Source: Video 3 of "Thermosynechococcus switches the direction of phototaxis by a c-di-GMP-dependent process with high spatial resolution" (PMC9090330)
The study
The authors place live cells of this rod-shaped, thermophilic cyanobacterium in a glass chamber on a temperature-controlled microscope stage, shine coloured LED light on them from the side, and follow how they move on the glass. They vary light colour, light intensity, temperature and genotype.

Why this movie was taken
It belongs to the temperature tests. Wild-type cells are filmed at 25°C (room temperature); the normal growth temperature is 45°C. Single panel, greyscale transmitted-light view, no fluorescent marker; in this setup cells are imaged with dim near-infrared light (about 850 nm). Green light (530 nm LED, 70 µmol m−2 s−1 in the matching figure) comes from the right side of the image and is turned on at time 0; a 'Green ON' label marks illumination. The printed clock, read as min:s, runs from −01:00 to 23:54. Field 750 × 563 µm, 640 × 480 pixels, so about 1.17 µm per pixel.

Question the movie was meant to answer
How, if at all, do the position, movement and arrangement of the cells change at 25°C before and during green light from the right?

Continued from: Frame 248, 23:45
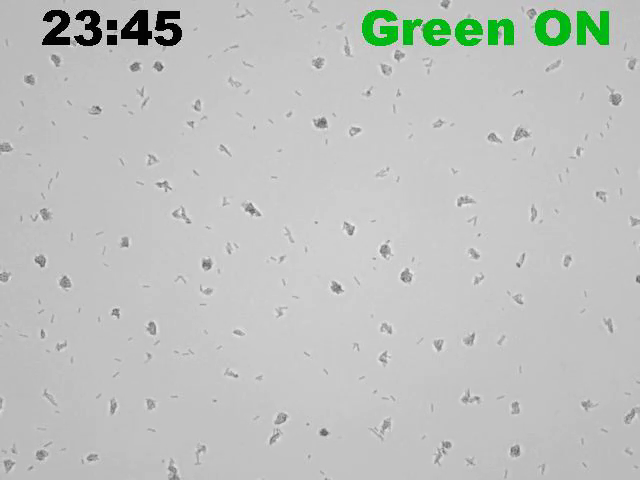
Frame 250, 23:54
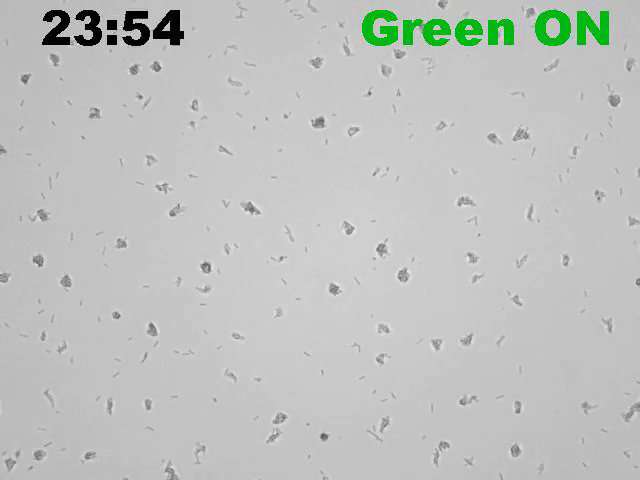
The groups fold, open and edge away from the lamp to the last frame, with most followed clumps gaining up to about 4 µm in these 9 s. One open, triangular group collapses into a compact body as its centre shifts roughly 7 µm away from the lamp, whereas a small V-shaped group folds into a dark knot with little advance along the light path. A bent chain closes into a side-by-side bundle, and a dark, elongated clump opens into a blocky one nearly in place. Probably pili retract and release between members within seconds. At least two lone rods also swing round, so some nearly stationary cells are not wholly inactive.

Over the movie, scattered cells gathered soon after lamp-on, and from about two to three minutes both groups and the mobile lone cells drifted away from green light, with direction set as a bias across many competing pulls. No such bias was present in the dark minute before. That is best explained as negative phototaxis by pilus-driven crawling, although the pili and the signalling are not visible and the lamp is never switched off again.

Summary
*Thermosynechococcus vulcanus* cells lack flagella. From other work, rod-shaped cyanobacteria like these crawl by extending, attaching and retracting type IV pili, while photoreceptors bias where the pili pull. Neither is visible here.

At −01:00 the cells were scattered, mostly single and pointing every way; through the dark minute they shuffled without direction while others settled. Gathering began about 30 to 40 s after lamp-on: short chains by 01:15, kinked and branched ones by 02:18, compact clumps by 05:36, far too fast for division. A drift away from the lamp emerged at about two to three minutes, reached roughly 0.15 µm per second by about four, and held at a median of 0.15 to 0.2 µm per second (up to about 0.3 in the faster clumps) until 23:54. Lone rods that moved shared this direction; about half stayed in place early and four in five late. These stationary rods and dark specks rule out stage drift and make uniform flow unlikely.

Along the way groups fused, split, folded and reopened within seconds, and some moved sideways or briefly toward the lamp. Probably pili pull on both neighbours and glass, so light supplies a bias among competing local forces. Gathering, compaction and steering are therefore related but separable.

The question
Largely answered. Before light, cells are dispersed, pointing every way and moving without direction. In green light they gather into clumps with wider bare glass by 12:30, and they move away from the lamp through 17:27, 20:45 and 23:54. Intermediate frames are needed to follow individual clumps. Cell bodies show no common alignment, so the response is directed displacement, mostly seen in groups but shared by the mobile single cells.

Negative phototaxis is the best reading. The dark minute shows neither gathering nor bias although cells were settling, and in the study's companion movies at 45°C settled wild-type cells gather on lamp-on, while a mutant lacking the pilus motor PilB does neither. This movie itself has no later dark period or reversed lamp.

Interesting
1. Clumps nearly all travel, while most lone rods stay still. Groups of only a few cells already move about as fast as large ones, and lone movers go the same way, so grouping is not needed for steering. The number of still rods stays almost constant as the mobile ones dwindle, which suggests that mobile cells are collected or leave, and stuck ones remain. The contrast is sure, the explanation probable. Test by tracking cells at several densities and dispersing clumps, then re-imaging them.

2. Some advances coincide with folding (16:24–16:33, 18:57–19:06, 21:12–21:21), and contracting groups gain slightly more than steady ones, yet most of the travel occurs with little change of shape. Retraction between cells may reel in trailing members as a small extra to crawling on glass. The coincidence is fairly sure, the mechanism a guess. Test with labelled pili, and with retraction-motor (PilT) mutants.

3. Cells move away from green light, which alone attracts them at 45°C in the companion movie, and the bias takes two to three minutes to appear although gathering starts within one. Cold may raise cyclic di-GMP: the genes for its turnover are transcribed more at 31°C than at 45°C (PMC5871770). Packing alone is an unlikely cause, since lone rods reverse too. Direction is sure; the signalling explanation is speculative. Test by swapping lamp sides, stepping temperature, and using a cyclic di-GMP reporter and receptor mutants.

